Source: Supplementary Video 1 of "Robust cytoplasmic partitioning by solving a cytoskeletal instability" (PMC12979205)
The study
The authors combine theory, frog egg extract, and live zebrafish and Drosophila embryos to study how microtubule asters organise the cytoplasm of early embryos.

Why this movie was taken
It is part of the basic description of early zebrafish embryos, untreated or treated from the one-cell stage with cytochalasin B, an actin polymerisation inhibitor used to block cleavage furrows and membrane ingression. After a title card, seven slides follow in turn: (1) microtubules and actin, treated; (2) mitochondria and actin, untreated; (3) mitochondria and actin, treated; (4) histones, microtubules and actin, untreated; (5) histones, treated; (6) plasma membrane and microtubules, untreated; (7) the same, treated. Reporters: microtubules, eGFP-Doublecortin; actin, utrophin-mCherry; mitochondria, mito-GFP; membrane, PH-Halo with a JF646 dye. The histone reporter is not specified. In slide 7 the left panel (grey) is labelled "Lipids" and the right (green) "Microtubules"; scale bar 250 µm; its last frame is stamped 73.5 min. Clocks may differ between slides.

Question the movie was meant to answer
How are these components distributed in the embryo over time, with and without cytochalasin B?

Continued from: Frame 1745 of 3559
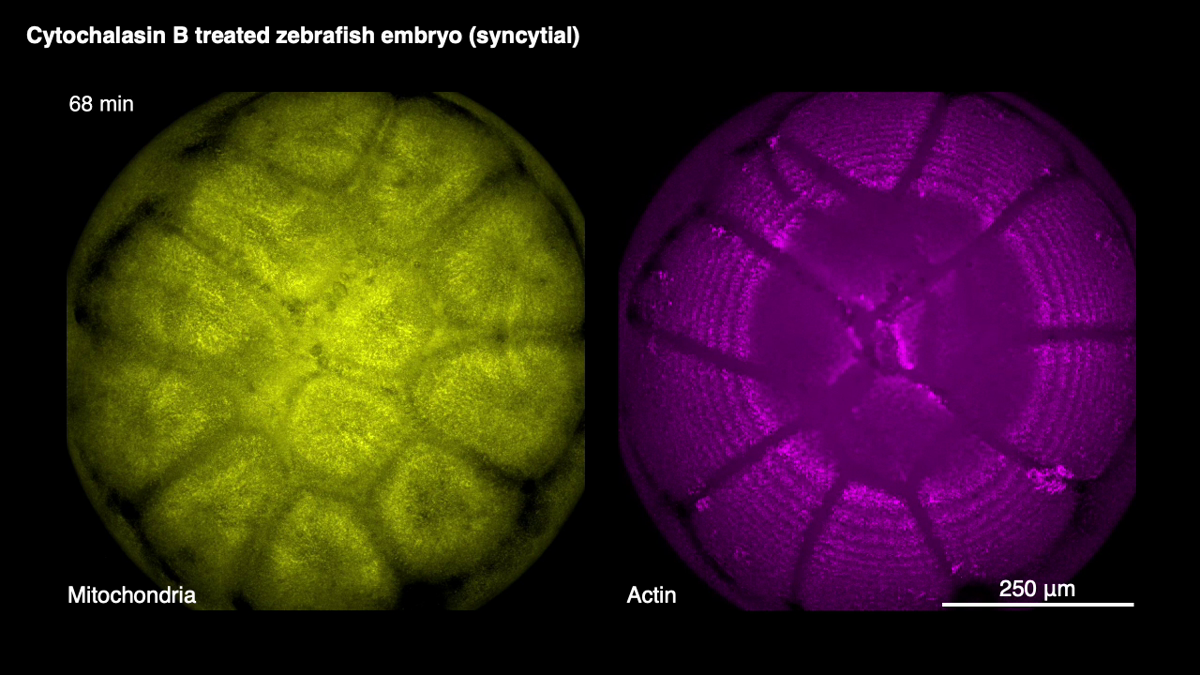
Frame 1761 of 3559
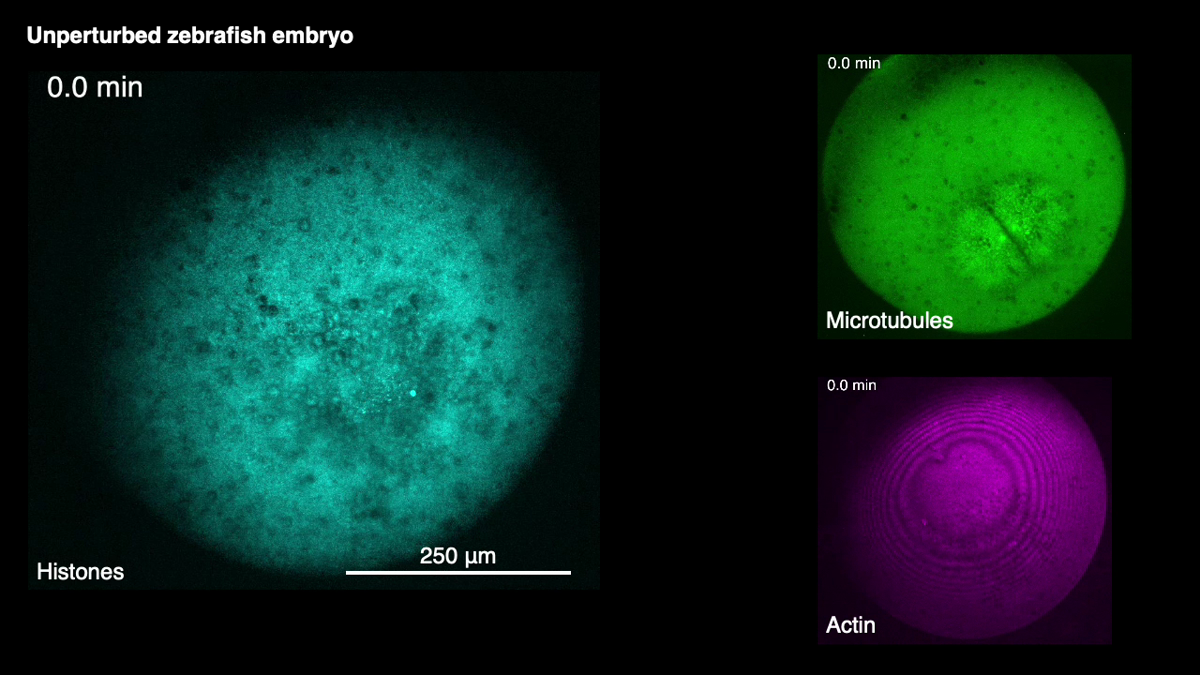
This untreated embryo, a new one with its own clock, is probably at the end of its first mitosis, when asters regrow from the spindle poles. Two Doublecortin-rich domains with granular, fringed edges lie side by side, still well inside a continuous cytoplasm. The thin, sharp Doublecortin-poor line between them is probably the zone where the asters meet. The treated embryo had a similar seam early on, so that feature does not need cytochalasin B.

Utrophin contours are nearly closed around the dome. Their one small notch lies away from the seam, and along the seam itself there is neither a dent nor a row of furrow actin. The asters are thus paired and separated before the cortex visibly responds above them, although a very shallow dip could be missed.

The histone reporter is mostly spread through the cytoplasm, as expected of a large maternal pool. No pair of nuclei is visible, perhaps because they lie out of focus; the single small bright spot could be chromatin or an aggregate.

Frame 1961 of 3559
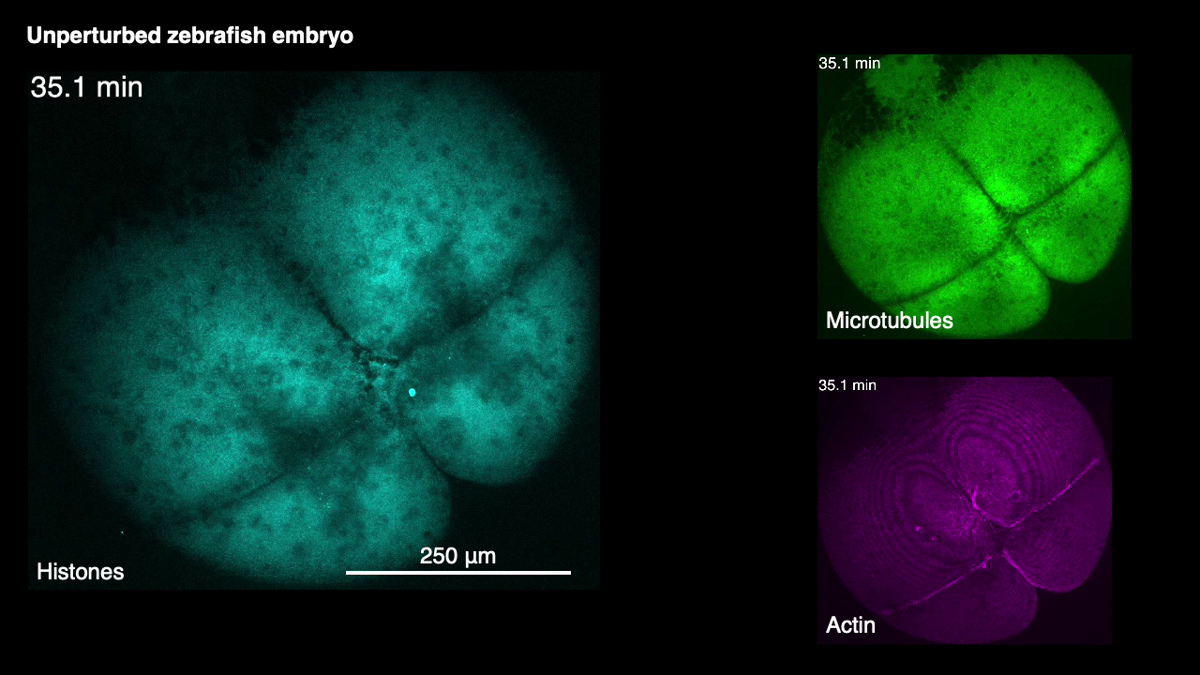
The untreated embryo completes its first cleavage and cuts both blastomeres at right angles, giving four cells by 35 min. The paired asters first expand across the blastodisc, filling most of it by 8 min. The Doublecortin-poor seam already separated them at 0 min, whereas utrophin gathers along it as patches by 3–5 min and a line by 8–11 min; the margin indents clearly by 19 min. The asters therefore probably set the division plane before much furrow actin assembles.

From 13.5 min Doublecortin brightens along both flanks of the furrow while the asters around it fade, probably as the second mitosis begins, and by 30 min it has narrowed to a streak toward one end. This resembles the zebrafish furrow microtubule array, which is thought to help deliver membrane and later shifts outward (PMC2686166). Histone-excluding vesicles also gather along the furrow, perhaps as membrane supply or displaced yolk.

The second cycle repeats the order: new aster pairs emerge at 24 min without furrow actin between them, their seams are plain at 27 min when utrophin is only a faint thread, and strong actin lines follow by 30 min. The histone signal stays cytoplasmic, with no nuclei visible. The bright spot neither divides nor moves and also shows in the Doublecortin channel, so a polar body or aggregate fits better than segregating chromatin.

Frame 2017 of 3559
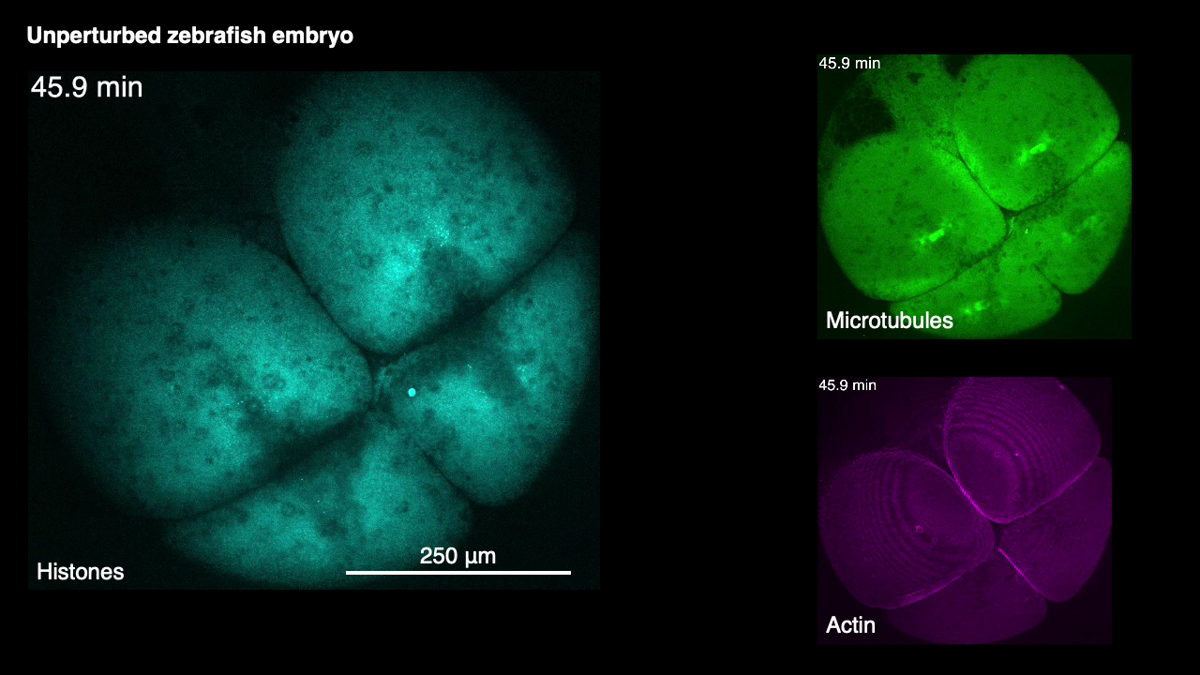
All four blastomeres enter mitosis, and their asters collapse as spindles form. At 35–38 min Doublecortin still shows a fibrous interphase network, densest beside the furrows. By 40.5 min it dims around small bright foci, probably centrosomes, and at 43 min short spindles appear in three cells while a bright rim persists along the furrows. By 46 min the spindles are longer, the fourth cell has fainter signal, and the rim has faded. This supports my earlier idea that asters are dismantled from the centre outward.

The spindles lie roughly parallel to the longer furrow, so the next cuts should cross it. Faint histone speckles now gather at the spindles, probably condensing chromosomes in a large cytoplasmic pool, though no metaphase plate is resolved.

Utrophin sharpens along the rounded edges of the upper and left blastomeres. Unlike treated seams that fade in mitosis, most of these boundaries outlast the asters, presumably because cortex and membrane now hold them.

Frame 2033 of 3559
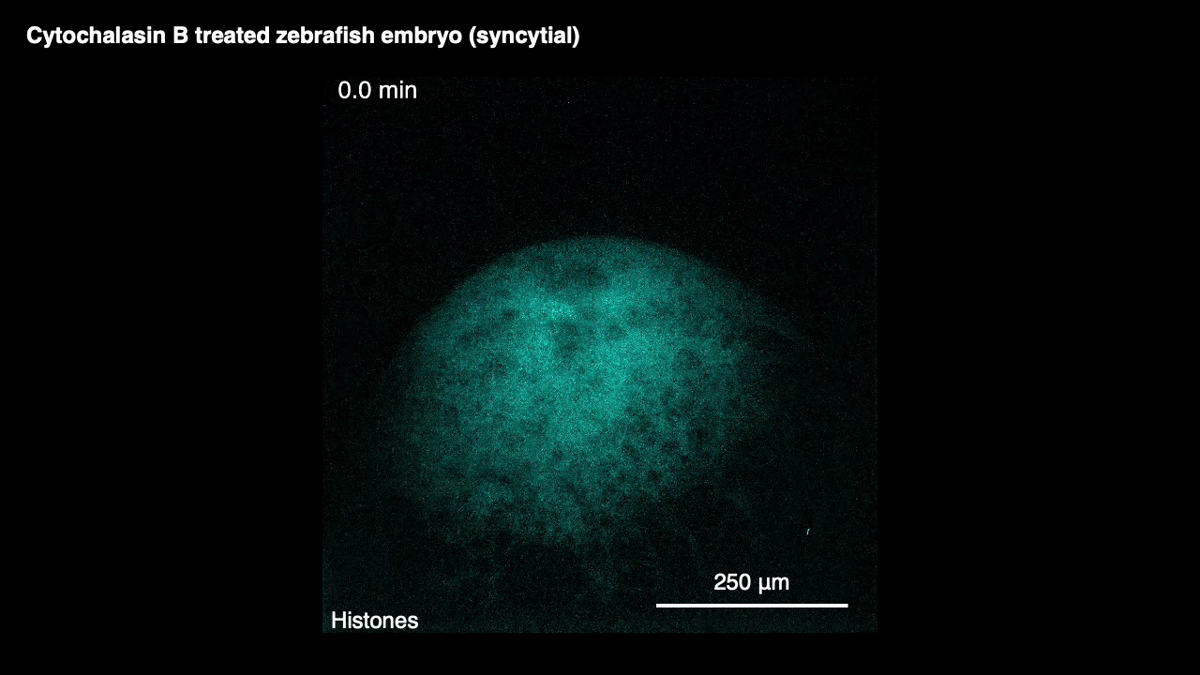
The treated embryo starts as one continuous cytoplasm filled with a large histone pool, so later nuclear multiplication can be followed from an undivided state. No furrow or histone-poor seam crosses the blastodisc, so it is probably still in its first cycle, although a later stage between seams cannot be excluded without a microtubule marker. Most of the reporter is diffuse, as in the untreated embryo and as expected of maternal histones supplied in excess for the rapid cycles ahead. Rounded gaps, densest toward the margin, are probably yolk granules or vesicles that exclude it.

A faint speckled patch about 40–50 µm wide, off the dome centre, resembles the speckles at the untreated spindles, so it could be condensing chromatin; a locally thicker or vesicle-poor patch of cytoplasm would look similar. Splitting into two clusters would support chromatin.

The untreated slide ended at 46 min with spindles still present, so my prediction for its third cleavage remains untested.

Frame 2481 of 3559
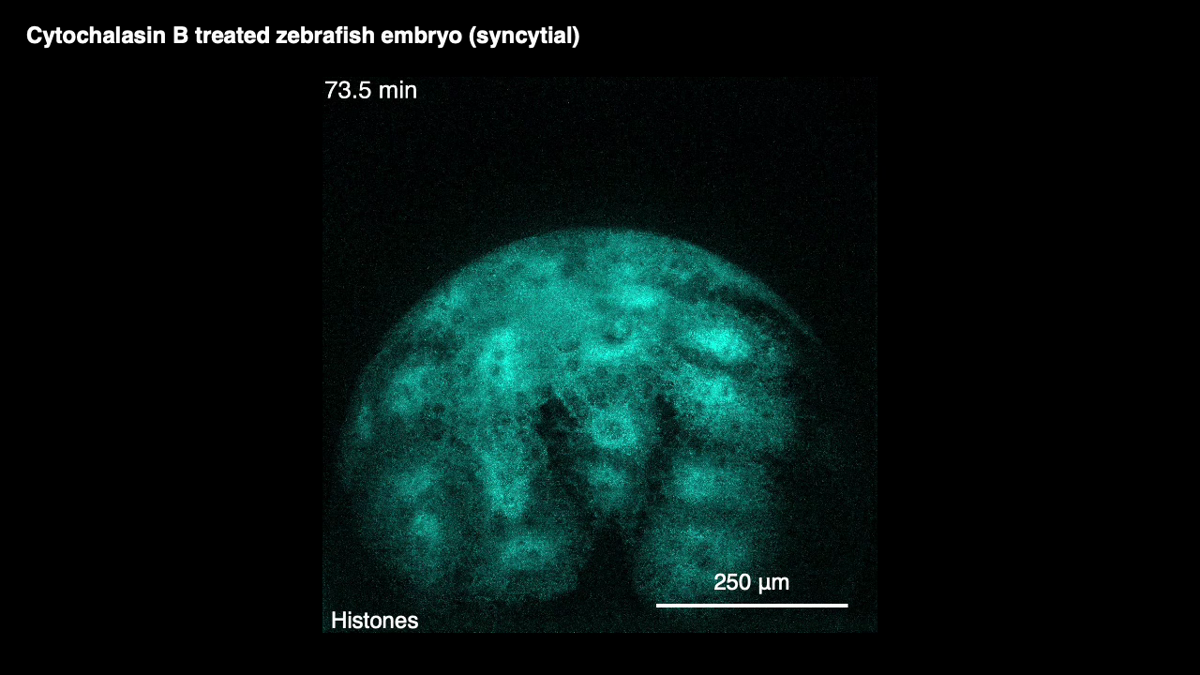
The treated embryo divides its histone pool into more and more territories. By 10–12 min a faint histone-poor stripe separates two domains in a continuous cytoplasm; it reaches the margin by about 20 min, and a cross-seam opens on one side by 37 min. Boundaries become ragged at 49 min, then sharpen around roughly eight to ten territories at 61.5 min. At 63–67 min the histone-rich centres brighten and several become rings around a paler core while the upper cross-seams blur; by 73.5 min about fifteen centres are present, several paired, so most have doubled in this last step. This probably reflects asters collapsing and regrowing with a division.

The centres are mostly 40–60 µm across, so they look too large for nuclei alone. They are more likely histone-rich cytoplasm gathered around nuclei, spindles or aster centres. The early speckled patch never resolves into two clusters, so my chromatin reading lacks support.

The oldest seam never closes after about 14 min, and its lower part widens into a gap, as a groove or displaced yolk would. With neither membrane nor actin labelled, this slide cannot say how much of that boundary is a furrow and how much is purely cytoplasmic.

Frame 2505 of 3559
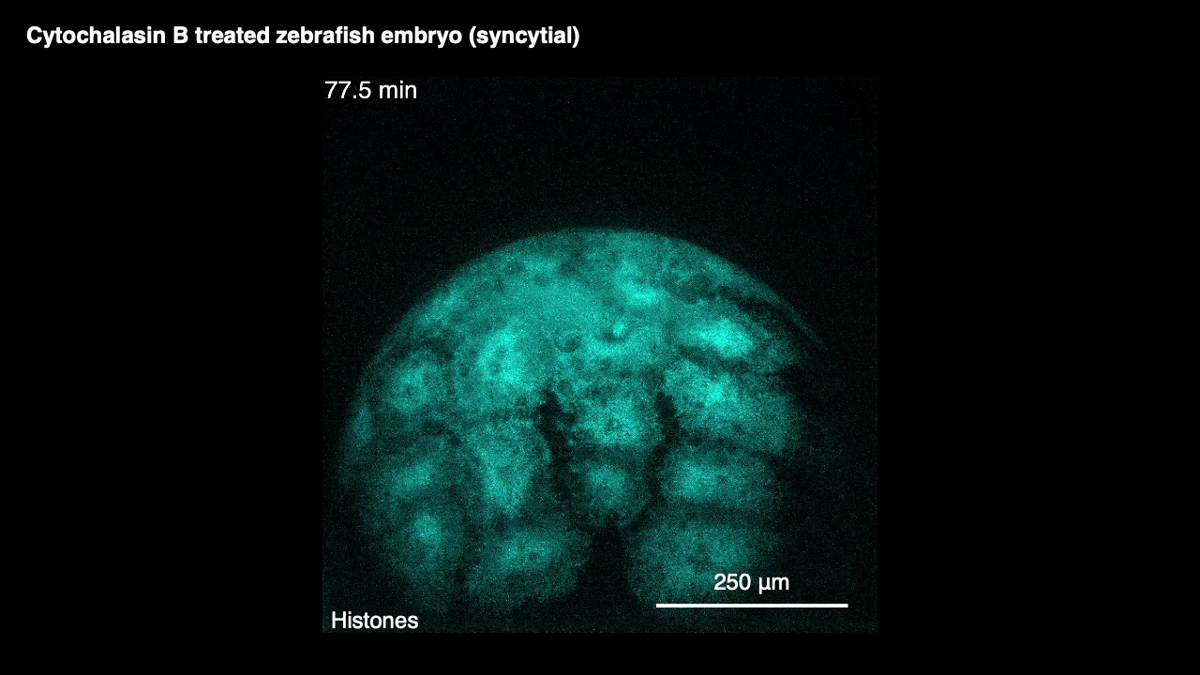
The treated embryo appears to be re-forming territories after mitosis: histone-rich cytoplasm spreads outward from existing centres until neighbours are separated by clearer seams. The ring in the central column fills in and broadens by 77.5 min, while the domain below it becomes larger and rounder. The elongated left-hand mass widens and a dark seam separates it from the domain above, and cross-seams also sharpen on the right. Centre number hardly changes, so this looks like expansion of territories already specified rather than another division. Growing asters probably reorganise the cytoplasm and leave a depleted zone where they meet, although this slide shows no microtubules.

Partitioning remains uneven, with the upper central cytoplasm still broadly continuous. The wide gaps beside the central column keep about the same area while their edges become crisper, so they have stopped growing but do not refill, and the persistent wedge at the lower margin could still be a groove. A compact bright spot near the dome centre might be chromatin or an aggregate.

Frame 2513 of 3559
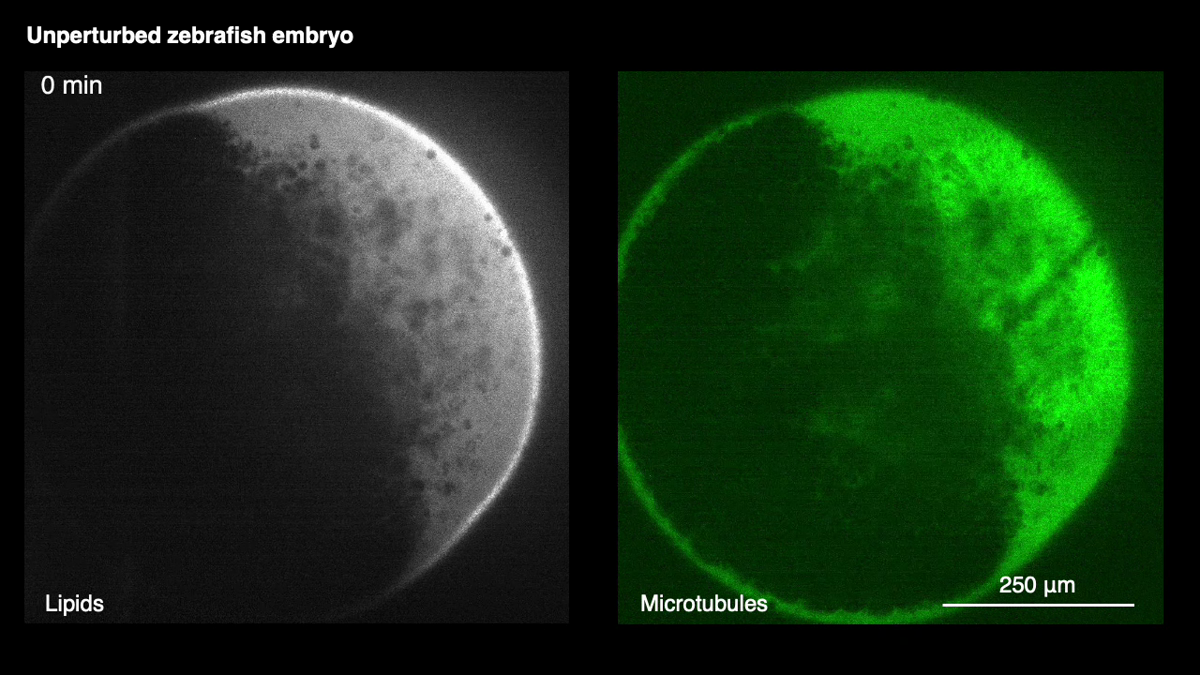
The untreated embryo already has its cytoplasm split between two asters while its plasma membrane still runs unbroken over the blastodisc, probably at the end of the first mitosis. In this side view, a Doublecortin-poor seam runs about 150 µm from the cortex almost to the yolk. PH-Halo shows neither a bright infolding nor a matching dark cleft there; its cytoplasmic pool fills the seam. The seam is therefore mainly a microtubule-poor zone where opposing asters meet, which settles for this embryo the groove question the utrophin slides left open. A membrane just starting to dip, or poor in the lipid PH binds, could still be missed.

Fibrous Doublecortin fills both sides and a thin layer around the yolk, probably yolk-cell cytoplasm. Some pale patches within the asters are also dim for PH-Halo, so they are probably yolk granules or other reporter-excluding structures. Small vesicles lie at the seam's cortical end, where a furrow would start. Nothing has moved at 0 min.

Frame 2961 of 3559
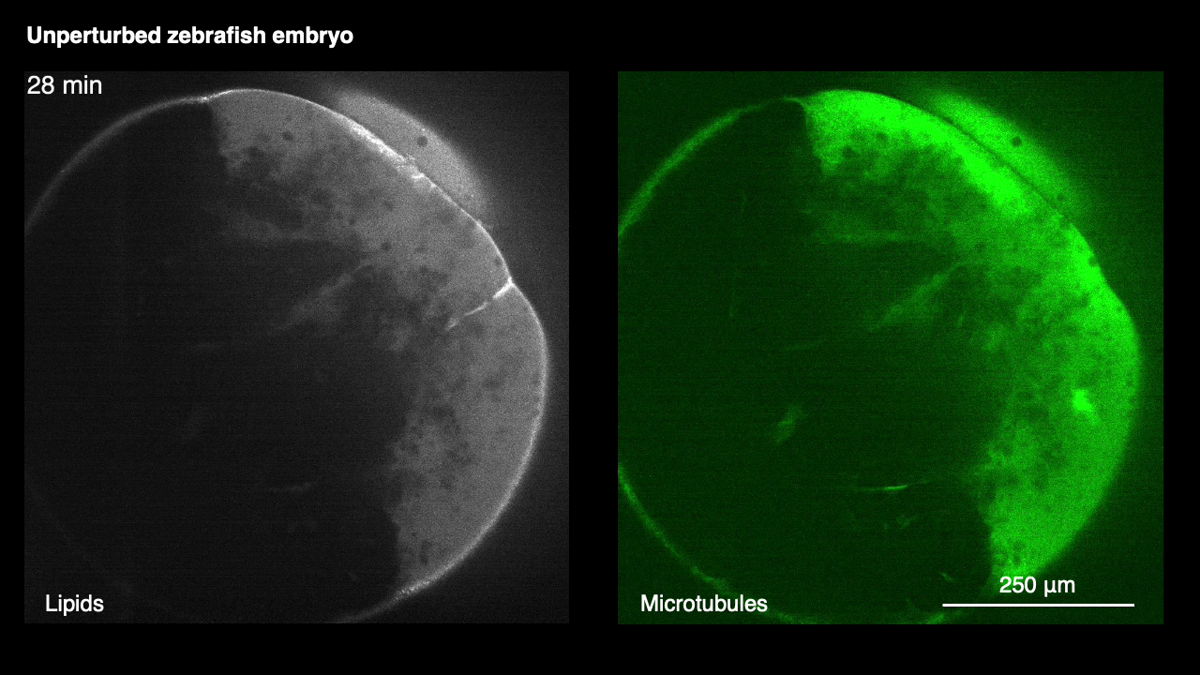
The untreated embryo now builds its membrane along a boundary the asters had already drawn. By 2 min the cortex dips at the seam's outer end, and at 4 min PH-Halo is bright only in the notch while the Doublecortin-poor zone runs far deeper. Membrane extends inward mainly between 10 and 14 min, reaching roughly 85 µm, which supports my 0 min reading that the seam came first. It still stops short of the yolk at 28 min, as expected of incomplete cleavage.

At 10 min Doublecortin concentrates on both flanks of the furrow, probably the furrow microtubule array, while the surrounding asters dim and a small spindle appears. The spindle is compact and bright at 12–14 min, then gives way by 18 min to regrowing fibres. Another spindle at 28 min, in the other blastomere, suggests a cycle of about 15 min.

The notch flattens from 18 min, probably as the blastomeres adhere. The membrane-bounded lobe seen from 20 min is probably a second-cleavage sister, although embryo movement could have brought it into the section.

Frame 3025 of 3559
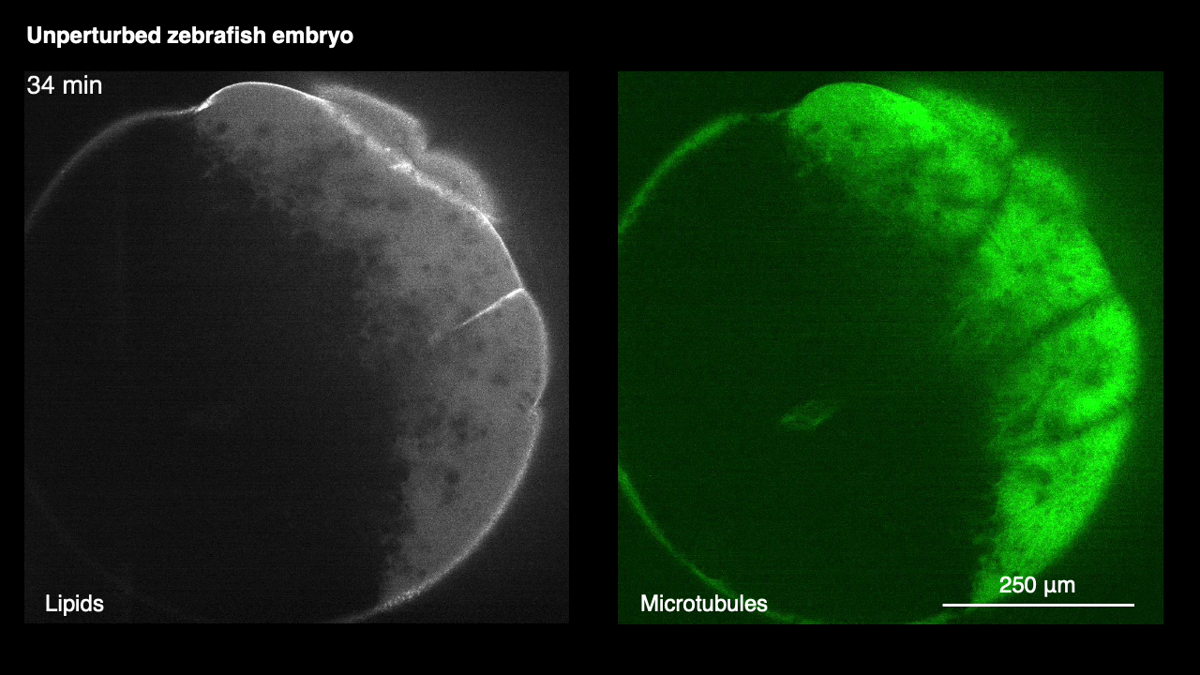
The untreated embryo leaves mitosis and redraws its cytoplasmic boundaries within about 4 min, again ahead of the membrane. The spindle in the lower blastomere enlarges and spreads at 30 min, and by 32 min fibrous Doublecortin refills the cell, with a faint seam across it. PH-Halo shows no clear infolding there until a small notch appears at 34 min, when the Doublecortin-poor seam already runs most of the way to the yolk. Mitotic kinase activity probably falls, letting asters grow out and stop where they meet.

A Doublecortin-poor band also returns along the first furrow by 32 min and continues past the membrane's inner tip, so neighbouring asters probably keep the still-open cytoplasm separated there.

The upper blastomere gains a seam aligned with a new cleft in the adjacent lobe. That near-synchrony supports the lobe being a second-cleavage sister, and the spindle-to-spindle interval still fits a cycle near 14–15 min.

